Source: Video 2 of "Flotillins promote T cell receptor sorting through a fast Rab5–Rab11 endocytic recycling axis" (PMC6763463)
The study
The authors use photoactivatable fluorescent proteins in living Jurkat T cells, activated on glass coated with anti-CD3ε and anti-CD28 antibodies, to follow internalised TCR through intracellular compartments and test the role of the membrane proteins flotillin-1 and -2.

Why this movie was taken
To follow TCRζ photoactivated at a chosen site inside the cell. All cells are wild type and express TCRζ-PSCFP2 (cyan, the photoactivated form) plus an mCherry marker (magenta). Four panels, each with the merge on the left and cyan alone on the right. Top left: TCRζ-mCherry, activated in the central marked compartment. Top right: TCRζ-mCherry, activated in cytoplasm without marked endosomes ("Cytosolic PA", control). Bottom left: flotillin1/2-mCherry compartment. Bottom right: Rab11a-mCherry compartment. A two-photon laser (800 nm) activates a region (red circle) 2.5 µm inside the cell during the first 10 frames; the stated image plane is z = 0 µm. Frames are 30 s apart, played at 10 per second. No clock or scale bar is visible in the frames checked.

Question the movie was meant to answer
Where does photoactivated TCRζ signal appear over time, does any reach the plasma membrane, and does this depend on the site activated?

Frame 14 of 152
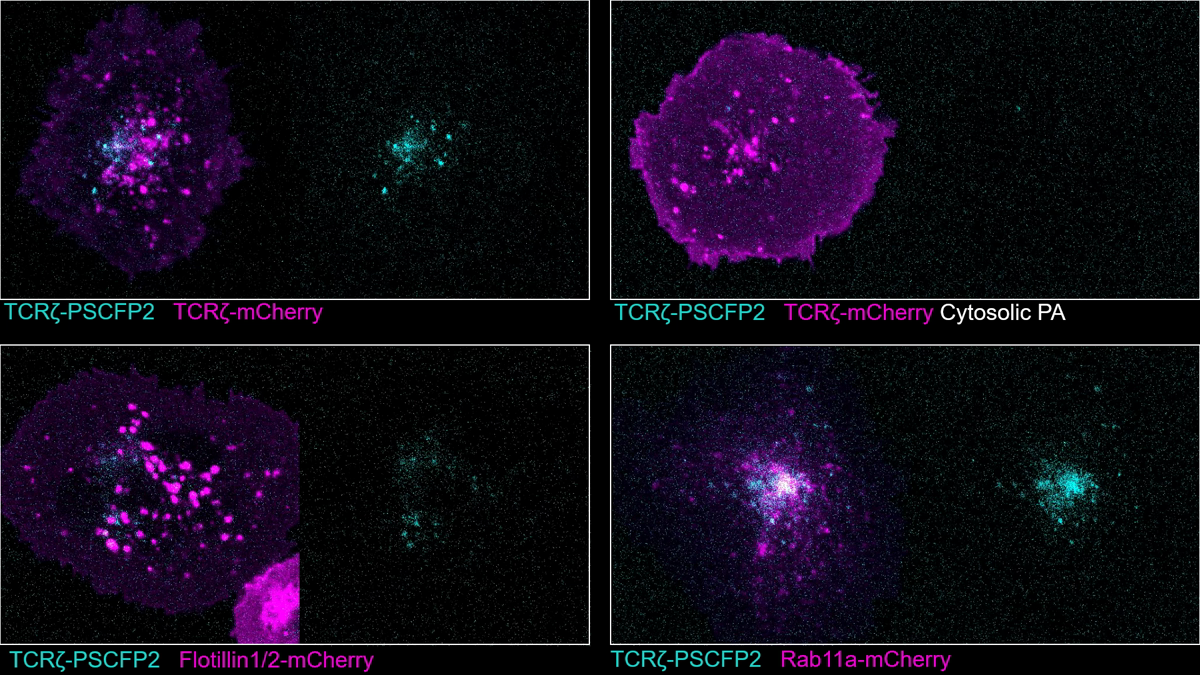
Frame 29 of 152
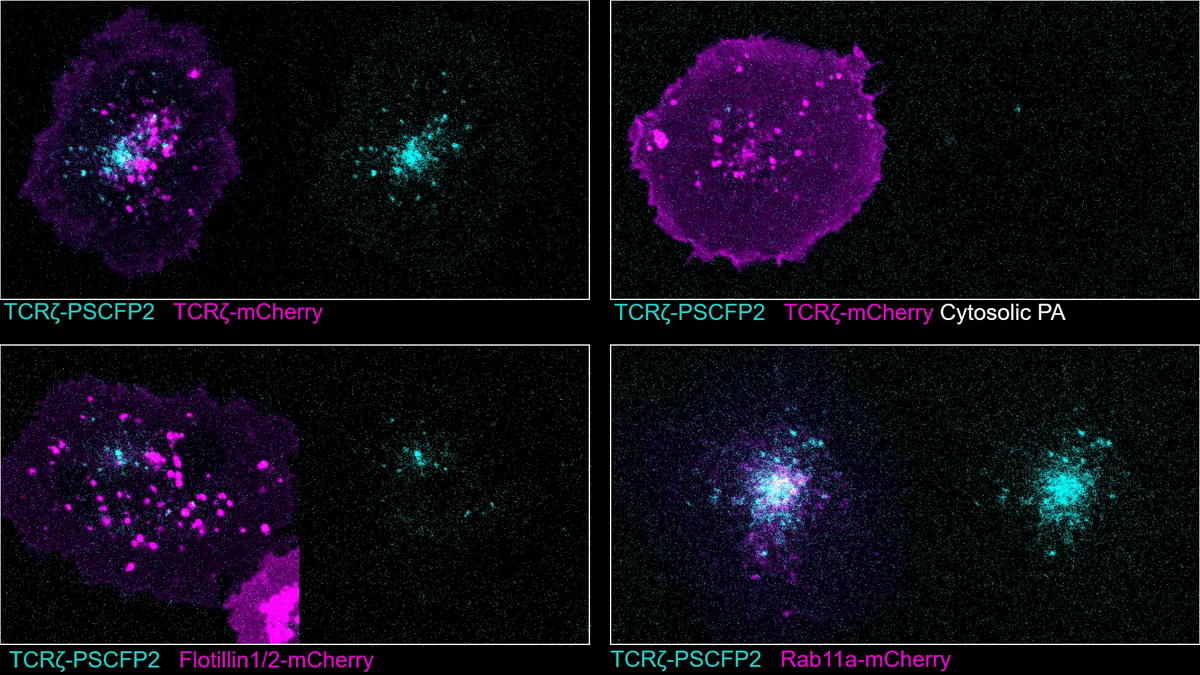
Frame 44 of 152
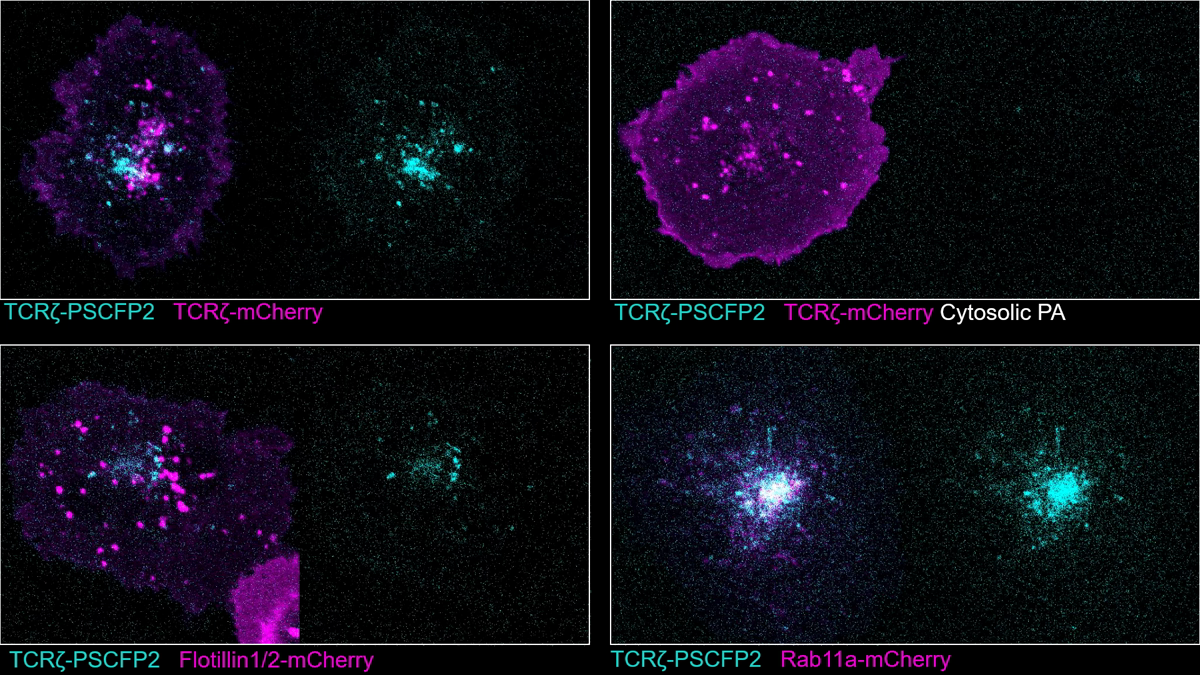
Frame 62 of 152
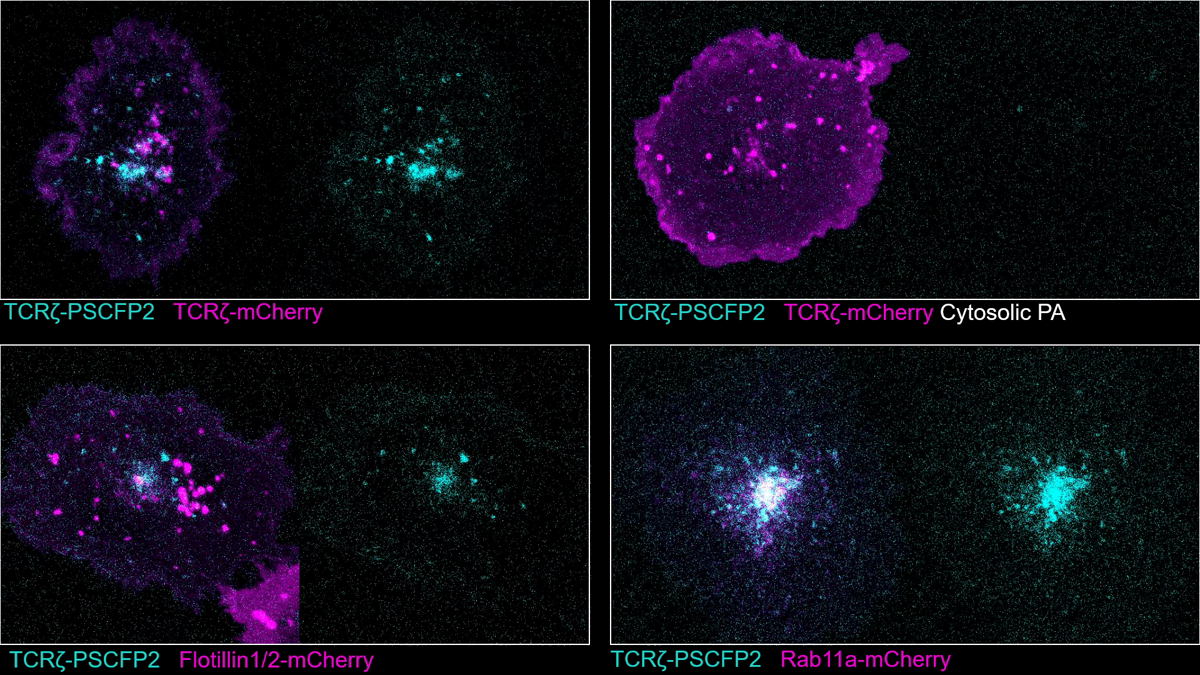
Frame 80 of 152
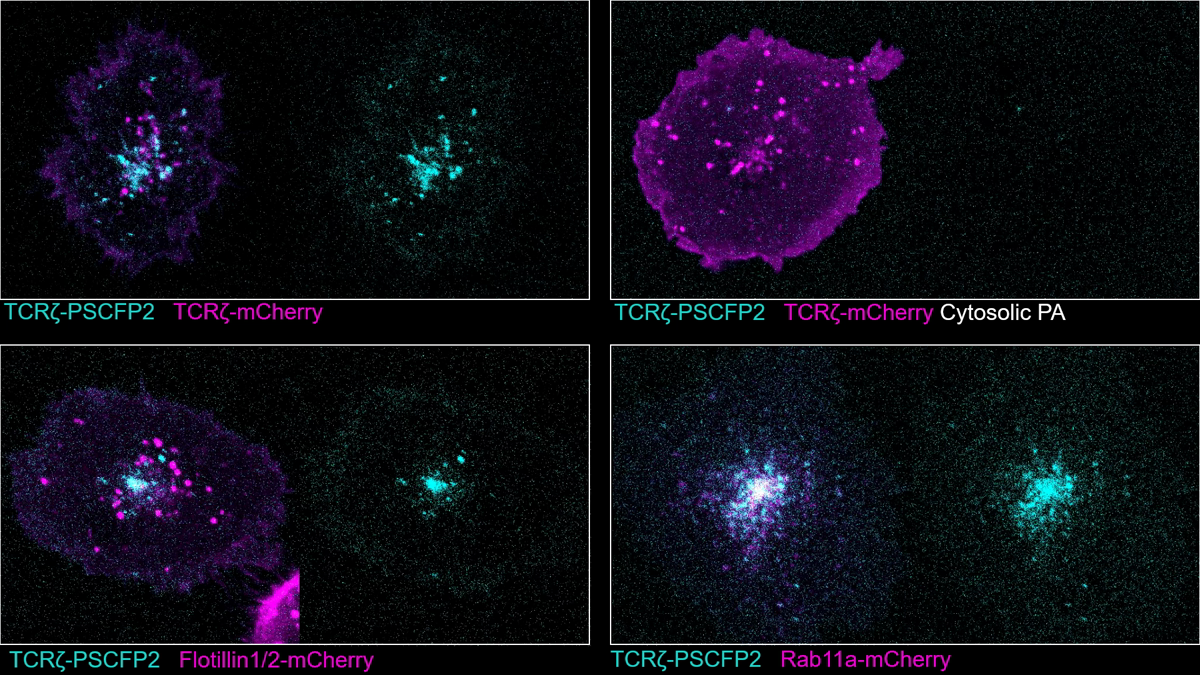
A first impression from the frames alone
Photoactivated TCRζ sits beside the large flotillin vesicles, not in them. Seen: although the flotillin compartment was targeted, nearly all large flotillin vesicles stay free of TCRζ-PSCFP2. TCRζ spots form separate structures that abut them (a row beside the vesicle cluster around frame 44, again at frames 60-63). From about frame 49 the TCRζ core overlaps only fainter flotillin signal. The vesicles surround the core repeatedly for over 10 min without filling. Inference: flotillin may mark two classes, bright vesicles poor in mobile receptor (late endosome or lysosome-like, or an overexpression product) and dim flotillin membranes that carry or sort TCRζ. Flotillin would then act next to the cargo or on only part of it. Alternative: the bright vesicles hold TCRζ but lay outside the activated spot.

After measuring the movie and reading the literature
Labelled receptor rarely enters the big flotillin vesicles
In the one T cell filmed, receptor lit up from a spot inside the cell mostly stays out of the bright flotillin vesicles; the paper already counts this low overlap, and the movie cannot say whether those vesicles lack receptor or hold receptor that was never lit.

The claim is that TCRζ photoactivated from the flotillin compartment sits beside, not inside, the large flotillin vesicles. It rests on one cell.

Still untested: no whole-cell activation, no organelle marker, no second flotillin cell. Cause and vesicle identity are therefore inference.

What is seen: over 41 distinct images the cyan core brightens tenfold, yet the twenty brightest flotillin vesicles keep a cyan excess of 4.8 to 9.9 grey levels, much as in frame 1. The measure can detect filling: Rab11a blobs go from 0.5 to 38. Of 555 cyan spots away from the core, 15.7% lie on bright flotillin vesicles, against 6.1% for rotated positions and 33% on Rab11a blobs.

Two results go against the wording. Overlap is low but above chance, and vesicles near the core end slightly above control (+10.8), so they are not free of receptor. Abutment fails: 0.333 of spots lie 4-12 px from a bright vesicle against 0.329 in the control. The rows seen by eye need only crowding. Faint flotillin does overlap the core above measured bleed, but out-of-focus light could give it.

The idea of two functional flotillin classes is neither shown nor excluded. Against it, TCRζ-mCherry, the receptor itself, meets photoactivated spots just as rarely in another cell (16.9%); activation lights only a small patch of all TCRζ (Fig. S2a); and in Movie 3, with all TCRζ visible, bright flotillin blobs carry TCRζ (one TIRF cell). For it, TCRζ-mCherry blobs fill three times more than flotillin vesicles at the same distance, so those vesicles may truly receive less.

The core fact is in the paper. Figure 2h plots 11.8% flotillin overlap against 8% random and 26.7% Rab11a, close to this cell; Figure 3d gives 15% flotillin-positive fusions. The same group later proposed transient action. Late-endosome-like flotillin vesicles with little Rab11 are known when flotillin is upregulated.

Best reading, about 55%: lit receptor moves mainly in Rab11a-type carriers past a largely separate flotillin pool that may hold unlit receptor. Two functional classes remain at about 25%. What is left as new is small: bright vesicles gain little for 12 minutes in one cell. Whole-cell activation with LAMP1 and Rab11a markers would decide it.

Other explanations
1. Two functional flotillin classes, dim membranes carrying or sorting TCRζ and bright vesicles poor in mobile receptor (first reader): about 25%. For: bright vesicles fill less than TCRζ-mCherry or Rab11a blobs; flotillin haze in the core above measured bleed. Against: Movie 3 bright blobs hold TCRζ; haze may be out-of-focus or unresolved vesicles; sorting by it is untested.

2. Flotillin acts by brief contact beside the cargo: about 10%. For: transient contact proposed by the group and flotillin-Rab5 contacts in this paper. Against: no abutment above control; 30 s sampling cannot resolve contacts.

3. Channel lag or misregistration: under 5%. Methods state simultaneous scanning; Rab11a overlaps well in the same assay.

4. Display saturation hiding cyan inside magenta: under 5%. The separate cyan panel, aligned at +299,+1 px (r=0.95), was used for all counts.

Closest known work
Nearest: PMC6763463 (source, opened): same assay, near-random flotillin overlap of photoactivated TCRζ vesicles. Left as new: only that the bright vesicles gain little over 12 min in one cell, and the bright/dim distinction, which is not established.

PMC9400314 (opened, passages): same group. Flotillin vesicles 'only moderately co-localised with Rab5 and Rab11'; transient interaction proposed; shown for transferrin.

PMC5913236 (opened, passages): 50.7% of newly endocytosed TCRζ vesicles coincide with flotillin-2. Earlier stage; argues against receptor-free flotillin vesicles in general.

PMC7311376 (opened, passages): upregulated or ectopic flotillins gather in perinuclear and peripheral LAMP1/CD63/Rab7 vesicles, few Rab11-positive. Similar look; not T cells.

PMC11775717 (not opened; abstract only): review of that pathway.

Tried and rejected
- Image cross-correlation gave a positive zero-shift peak for flotillin (0.213). It speaks for some overlap, but red may contain compression bleed from cyan noise, so object counts with the separate cyan panel replaced it.
- Dimmer flotillin peaks overlap spots more (30% against 6%), which would favour the two-class idea. Not used: TCRζ-mCherry dim peaks do the same (37% against 7%), and faint red can be bleed.
- Alignment at zero vertical shift gave r=0.44; the flotillin panel needs +1 px.
- My earlier wording that the same-protein control is decisive was withdrawn after a check.
- A check returned nothing; a check was cut off, its core comparison redone in a check. A check was an empty placeholder.

